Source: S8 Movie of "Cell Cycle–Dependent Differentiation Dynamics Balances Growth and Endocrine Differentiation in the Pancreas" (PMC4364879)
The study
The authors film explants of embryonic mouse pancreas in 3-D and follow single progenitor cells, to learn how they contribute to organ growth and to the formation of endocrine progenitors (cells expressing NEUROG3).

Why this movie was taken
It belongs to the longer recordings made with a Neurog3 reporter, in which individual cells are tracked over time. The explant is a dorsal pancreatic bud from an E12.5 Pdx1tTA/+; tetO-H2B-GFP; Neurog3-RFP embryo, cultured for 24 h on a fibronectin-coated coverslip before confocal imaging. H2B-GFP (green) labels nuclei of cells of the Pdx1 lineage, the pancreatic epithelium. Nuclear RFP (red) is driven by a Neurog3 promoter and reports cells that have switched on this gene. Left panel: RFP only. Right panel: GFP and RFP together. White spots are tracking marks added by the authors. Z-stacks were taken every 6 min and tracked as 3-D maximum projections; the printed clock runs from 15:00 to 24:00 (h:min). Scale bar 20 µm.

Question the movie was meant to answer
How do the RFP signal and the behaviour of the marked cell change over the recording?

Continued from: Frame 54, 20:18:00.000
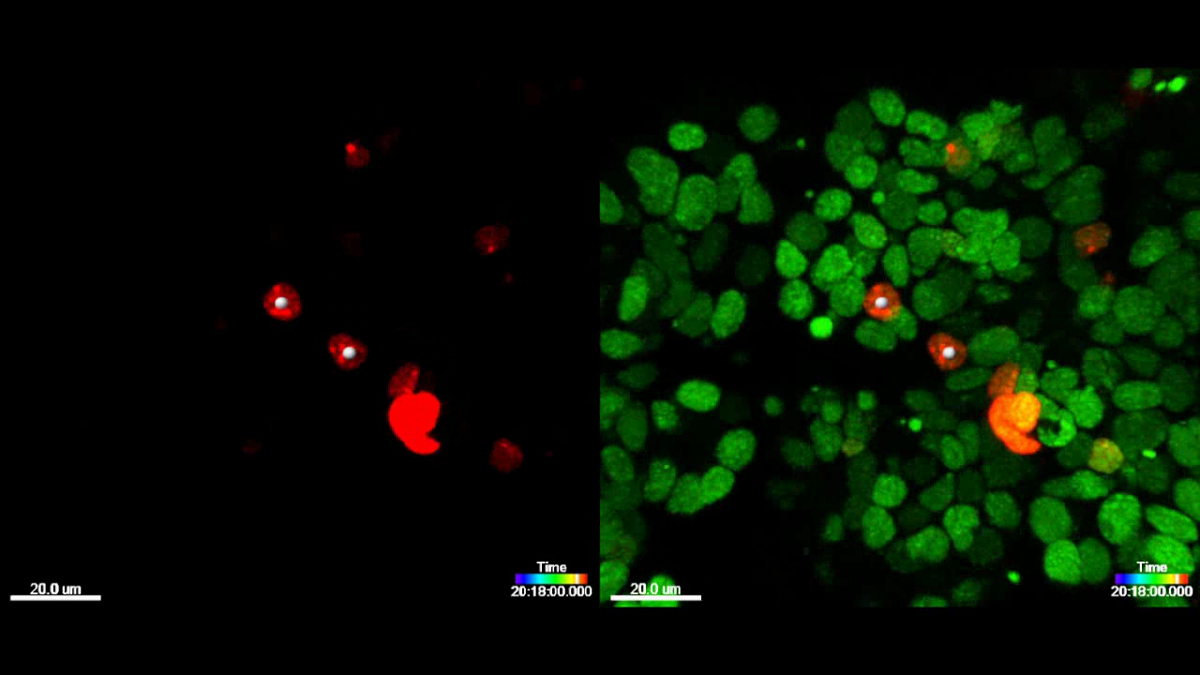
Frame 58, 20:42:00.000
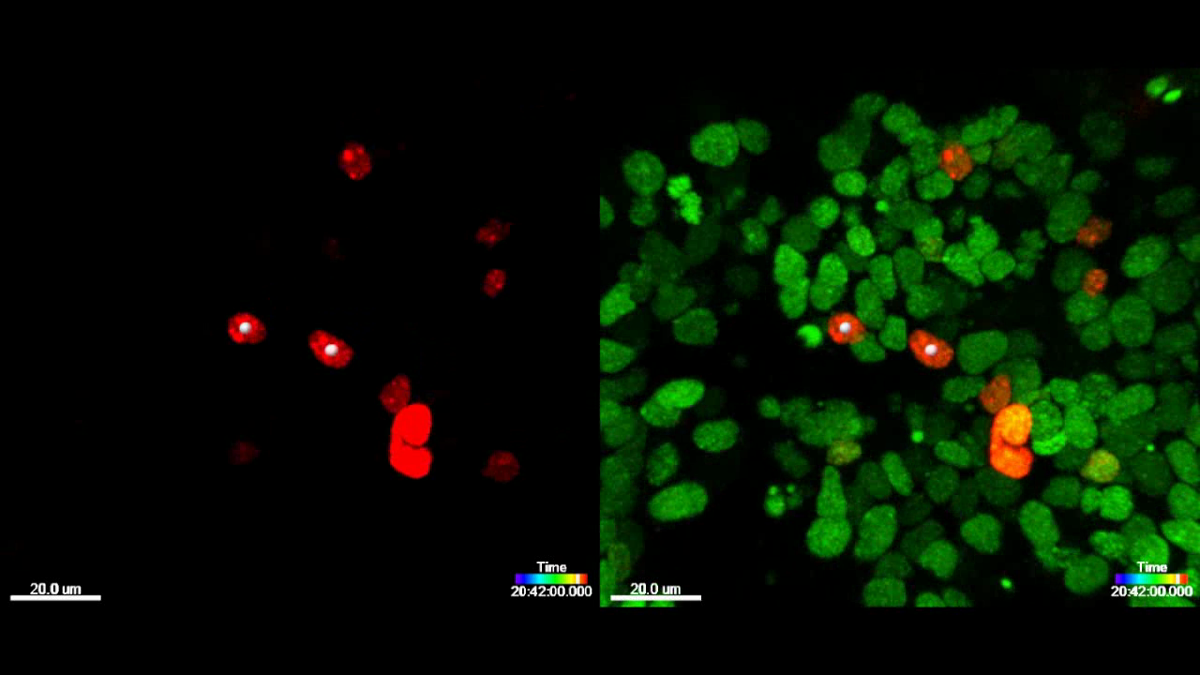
The Neurog3-positive sisters stop moving apart and now travel in the same direction along the edge of the mass. Their separation stays at 18-20 µm while the leading sister advances about 10 µm and the trailing one about 4 µm, mostly late. Neighbouring nuclei shift only 2-3 µm, so the leader at least is moving through the tissue, by its own migration or by local pushing. Both nuclei remain in interphase, and the trailing sister catches up with the leader in RFP: its signal rises by about half while its H2B-GFP rises much less. Reporter is therefore probably still being made well after re-import, although depth may contribute.

The strongest pair relaxes from crescent-and-core into two rounded, abutting nuclei, and the dimmer reporter cell stays against them, strengthening the case for a small cluster. The sisters are not joining it.

The ring-shaped RFP-negative nucleus beside the pair shows no chromosome plate or separation after 24 minutes, making mitosis less likely. Elsewhere, an RFP-negative progenitor becomes ragged at 20:36 and forms bright, lobed chromatin clumps by 20:42, very probably mitosis.

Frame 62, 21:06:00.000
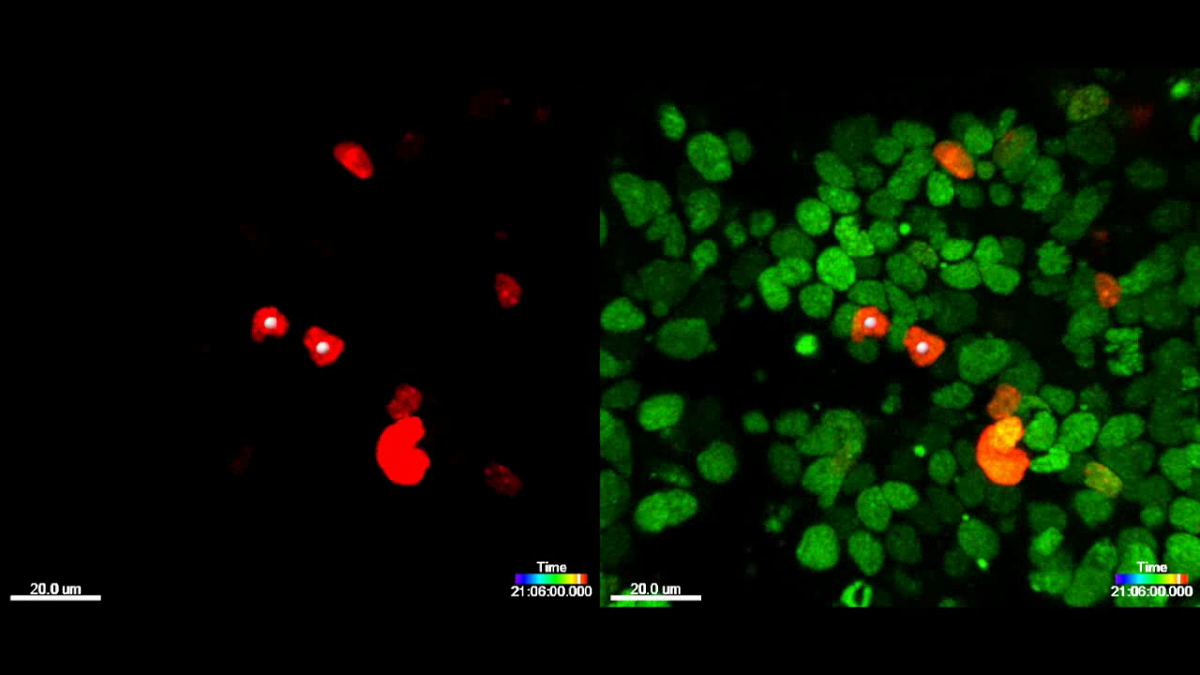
The Neurog3-positive sisters are reapproaching. Their spacing holds near 20 µm until 20:48, falls to about 17 µm by 21:00 and is 13 µm at 21:06. Most of the closing comes after 20:54, when the leading sister reverses and moves about 7 µm back while the trailing one barely shifts. Their separation was therefore not a sustained dispersal. The leader's interphase nucleus stretches, then hooks around an RFP-negative neighbour, while its sister's becomes angular, so both are probably squeezing through or being pushed by crowded cells. RFP grows by about a third in both, more than their H2B-GFP and as some other reporter cells fade, which favours continued accumulation, though depth could contribute.

The strongest pair returns to a crescent-and-core arrangement with the dimmer cell still touching, further support for a small cluster.

The ring-shaped RFP-negative nucleus beside them gives way to a rounded nucleus next to a separate one, so the ring was probably overlapping nuclei. Progenitor division goes on: the lobed chromatin seen at 20:42 draws apart into two masses about 7 µm apart at 20:48, consistent with anaphase, and another RFP-negative nucleus across the mass shows thread-like chromosomes at 21:00 and clumps by 21:06, probably early mitosis.

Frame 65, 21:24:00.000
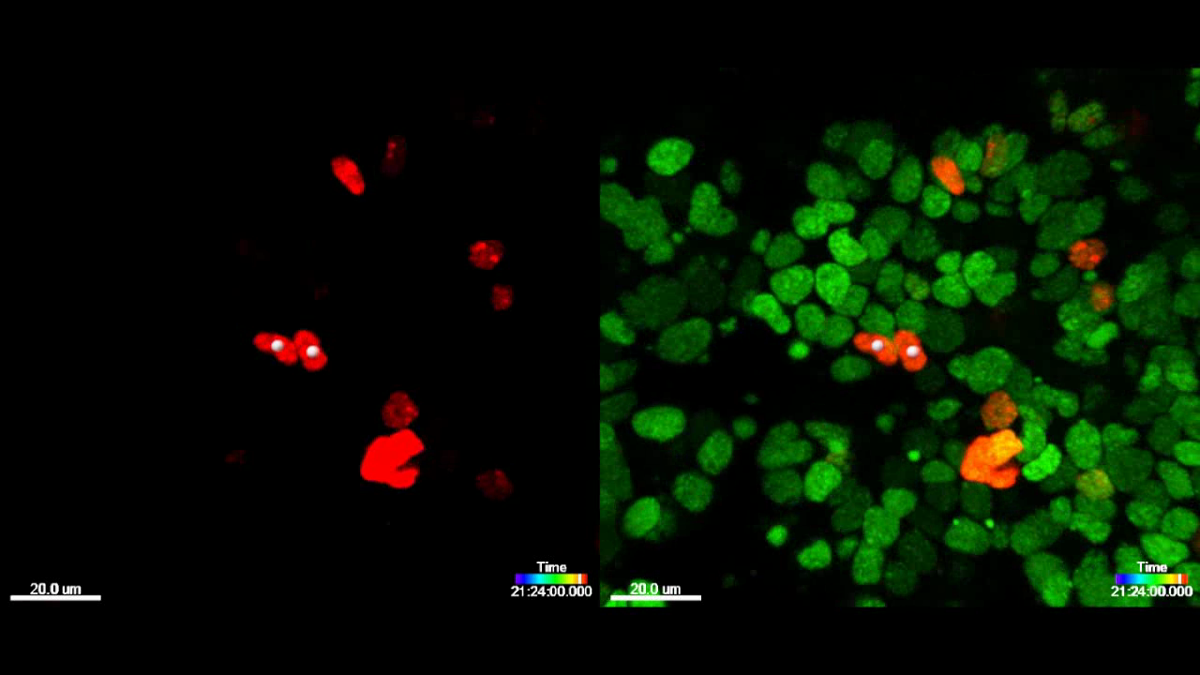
The Neurog3-positive sisters come back together and end side by side, about 100 minutes after their division finished. Their spacing falls from 13 µm to about 10 µm at 21:12 and 8 µm at 21:18, then holds. The former leader covers most of the distance, about 5-6 µm, but nuclei above it shift 3-4 µm the same way, so tissue movement carries part of it. Its hooked nucleus straightens and elongates as it clears the RFP-negative neighbour, while its sister's turns upright, consistent with squeezing through crowded cells. Abutting nuclei suggest cell contact, so my inference that no lasting adhesion holds them needs softening: they may adhere intermittently or have been pushed together. RFP stays similar in both, giving no sign of divergent fates.

The RFP-negative progenitor across the mass completes chromosome separation: its clumped chromosomes align in a plate at 21:12, part into two masses about 11 µm apart at 21:18 and lie as compact daughter masses at 21:24.

The strongest pair opens into a notched, two-lobed shape but stays joined, with the dimmer cell close by. Another speckled reporter-positive nucleus appears by 21:12 from a faint trace, too quickly for new RFP, so it probably entered the imaged depth.

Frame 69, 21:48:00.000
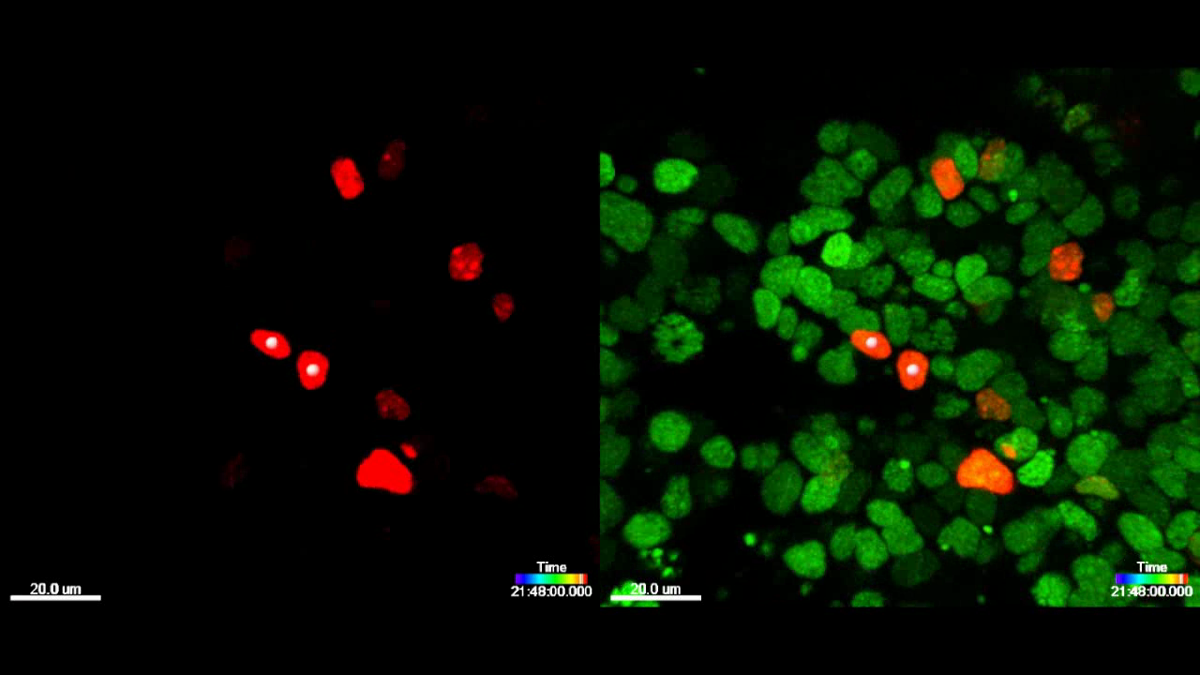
The Neurog3-positive sisters make contact only briefly and then part again, so their association looks dynamic rather than stable. Their spacing shrinks from 8 to about 6 µm at 21:30, with nuclei abutting, then grows to 12 µm by 21:42 and stays near 11 µm, leaving a clear gap. The former leader reverses and elongates as it withdraws, while its sister shifts about 4 µm toward the strongest pair. This favours transient adhesion or crowding over lasting pairing. Both remain in interphase with similarly strong RFP, so neither shows loss of the programme.

The strongest pair also changes: the nucleus richer in H2B-GFP shrinks progressively until only a small RFP patch remains over an RFP-negative neighbour. It is probably sliding out of the imaged depth or beneath its partner, though fragmentation is possible. The dimmer reporter cell is now separated from them, weakening my three-cell cluster.

Elsewhere, an RFP-negative nucleus resolves into condensed chromosomes by 21:42 and a clumped ring at 21:48, indicating early mitosis.

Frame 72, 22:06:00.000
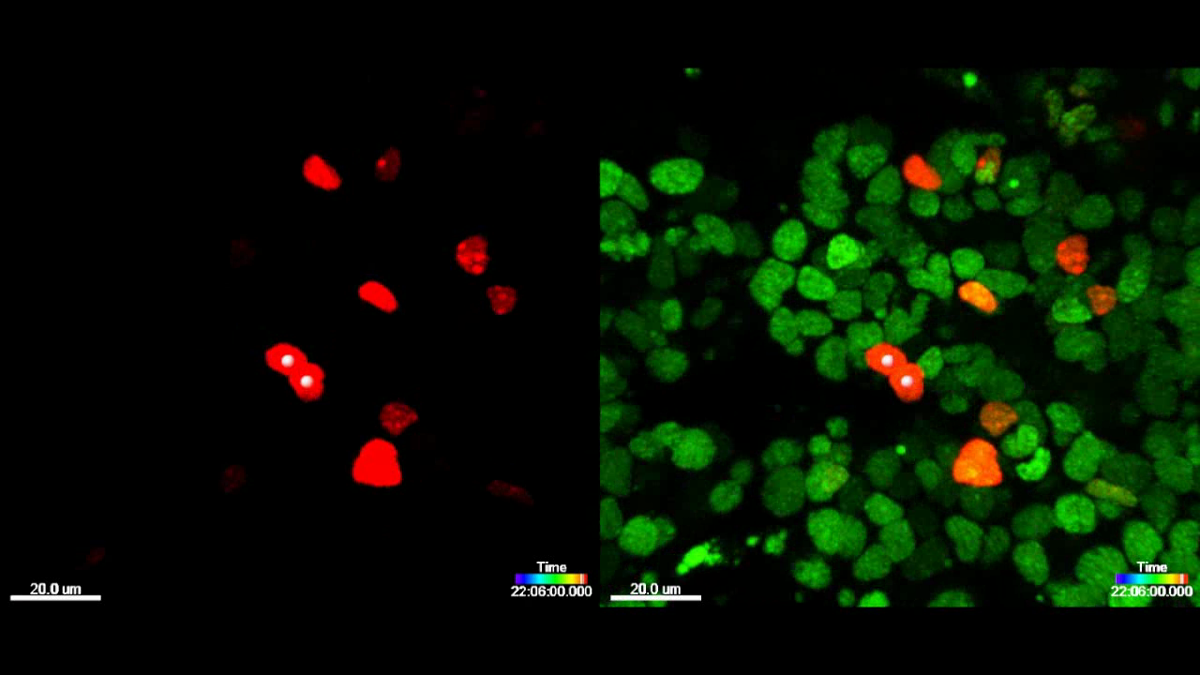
The Neurog3-positive sisters come back together for a second time since mitosis, so their parting at 21:42 was another reversible step. Their spacing falls from about 11 to 8-9 µm at 21:54, then to 6 µm at 22:06, where the nuclei abut or slightly overlap. The former leader covers most of the distance, about 5 µm, while its sister shifts about 3 µm. Repeated meetings make some attraction or adhesion more plausible, but crowding at the tissue edge could also return them to each other. Both nuclei become rounder, remain in interphase and keep similarly strong RFP.

Another reporter-positive nucleus nearby goes from a trace to strong RFP in 18 minutes, probably by moving into the imaged depth rather than by new synthesis. In the strongest pair, the small patch disappears by 21:54 without spreading fragments, favouring concealment over breakup; the dimmer cell edges back toward the remaining nucleus.

The RFP-negative mitotic ring is replaced by two small nuclei by 22:00, possibly its daughters, though separation is not clearly resolved.

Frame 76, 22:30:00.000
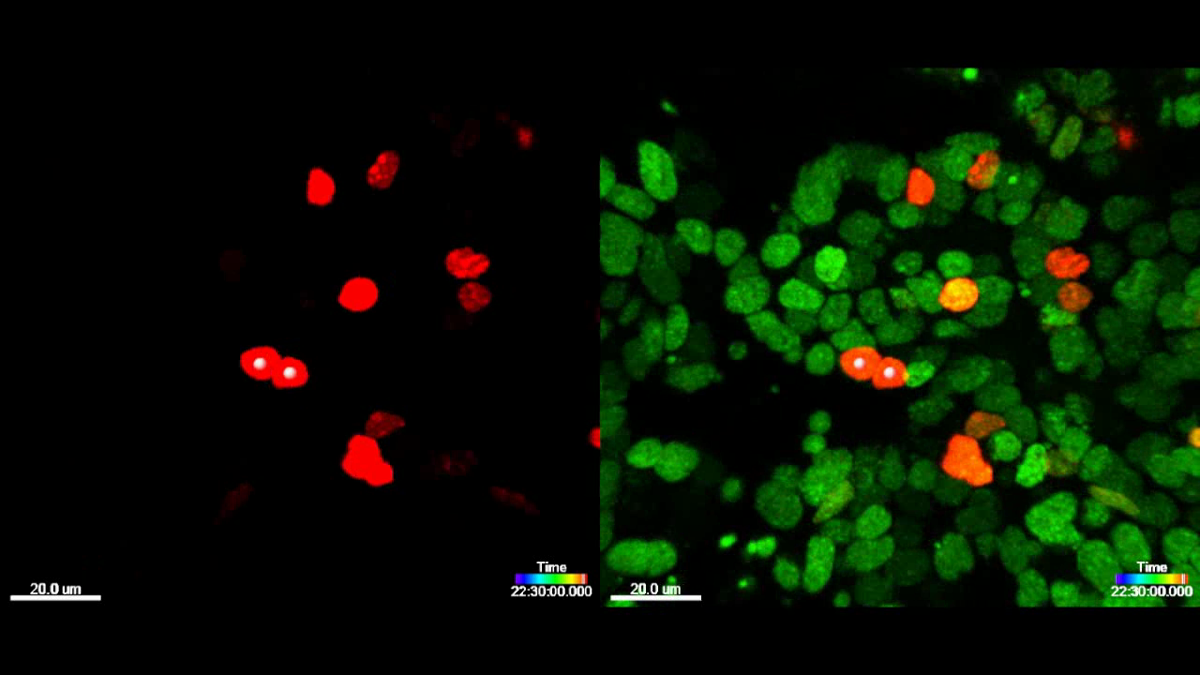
The Neurog3-positive sisters now stay together longer than at their earlier meetings, about three hours after anaphase. Their nuclei abut for the full 24 minutes, 6-8 µm apart, while the pair swivels from steep to nearly level along the edge of the mass. Most of the movement follows 22:18: the sister farther from the strongest reporter cell moves about 6 µm and the other about 5 µm, against about 3 µm for nearby nuclei. Tissue movement therefore carries much of it. Staying in contact while turning makes adhesion more plausible, though crowding could still confine them. Both remain in interphase with similarly strong RFP.

Only one of the two strongest reporter nuclei can still be seen. It bulges at one corner by 22:30, but it keeps the size of a single nucleus and an even H2B-GFP level, so this is probably deformation and not the return of its GFP-richer partner, whose fate stays open. The dimmer cell comes back into contact with the remaining nucleus, so a loose, shifting cluster is again possible. Two other reporter-positive cells also converge, from about 12 to 8 µm, suggesting that meetings between Neurog3-positive cells are not limited to sisters.

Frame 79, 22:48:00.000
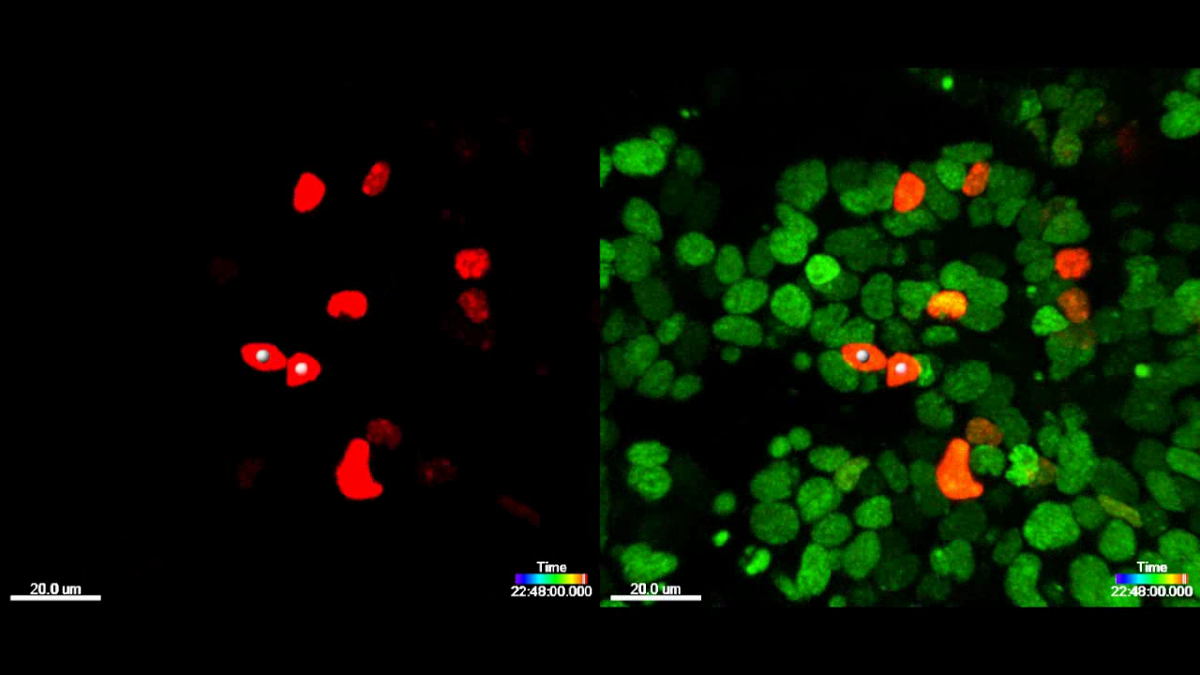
The Neurog3-positive sisters loosen their contact but do not fully separate. They stay pressed together, 6-7 µm apart, until 22:42, so this meeting lasts over half an hour; by 22:48 their spacing reaches about 9 µm, after each has moved only about 2 µm. One interphase nucleus becomes spindle-shaped and the other angular, with their narrowed ends nearly touching. This would fit cells pulling apart while still adhering, but squeezing between RFP-negative neighbours could produce the same shapes, and without a membrane marker adhesion cannot be confirmed. Similarly strong RFP in both still gives no sign of divergent fates.

Deformation is not special to sisters: an unrelated reporter-positive nucleus, rich in H2B-GFP, goes from round to kidney-shaped by 22:48. The remaining strongest reporter nucleus becomes concave where it fits around a round RFP-negative neighbour, with the dimmer cell still alongside; its former partner is not visible. The two other reporter-positive cells that had converged now lie nearly 10 µm apart, so their approach has not led to tighter clustering.

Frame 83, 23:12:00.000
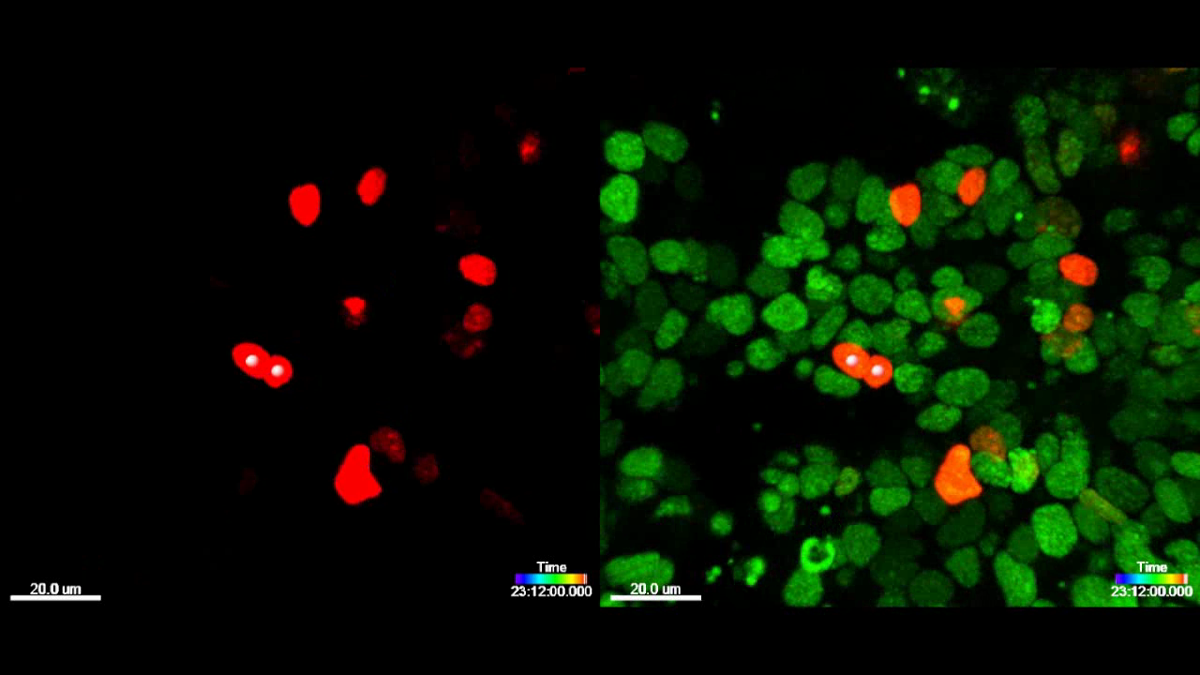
The Neurog3-positive sisters loosen further, then close again, so the narrowing seen at 22:48 was not the start of a lasting departure. Their spacing reaches about 10 µm at 23:00, with a slim gap, then drops to 6 µm by 23:12, when the nuclei overlap in projection. Both first move 3-4 µm away from the strongest reporter cell while nearby nuclei shift little, implying some movement through the tissue; the return is shared, the nearer sister closing in first and the farther one last. Their nuclei round up as if relieved of squeezing, and stay in interphase with similarly strong RFP. Another return favours intermittent adhesion, but confinement could do the same.

The kidney-shaped reporter-positive nucleus shrinks to a small patch, probably by leaving the imaged depth, although condensation in a dying cell is possible. Across the unlabelled space, an RFP-negative nucleus turns bright by 23:00, then becomes a smooth hollow ring; its proximity to GFP fragments suggests death or wrapping around debris, but early mitosis is not excluded.

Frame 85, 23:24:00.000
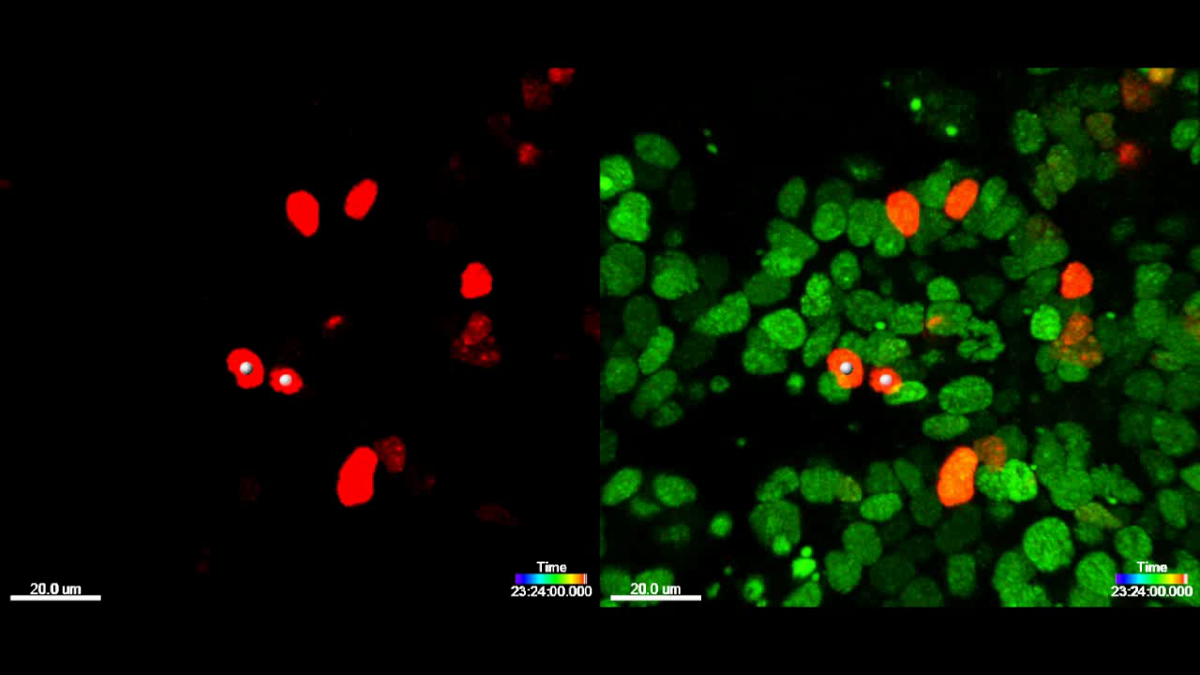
The Neurog3-positive sisters part again almost four hours after anaphase, another step in their intermittent association. Their spacing widens from 6 to 7 µm at 23:18 and about 9 µm at 23:24, opening a clear gap. Much of each cell's 2-3 µm shift is shared with nearby nuclei, so the separation needs only slight opposing movement. Both stay in interphase and RFP-positive; the smaller outline of the sister nearer the mass could reflect depth.

A nearby RFP-negative progenitor enters mitosis: its smooth nucleus becomes speckled at 23:18, then resolves into thread-like condensed chromosomes, consistent with late prophase or prometaphase. Uncommitted cells are therefore still dividing close to Neurog3-positive ones.

The formerly kidney-shaped reporter nucleus re-expands at 23:18 and shrinks again by 23:24, which favours movement through the imaged depth over death. By contrast, the hollow RFP-negative ring opens into a crescent and gives way to compact bright bodies without resolving chromosomes, so apoptosis is now more likely than mitosis.

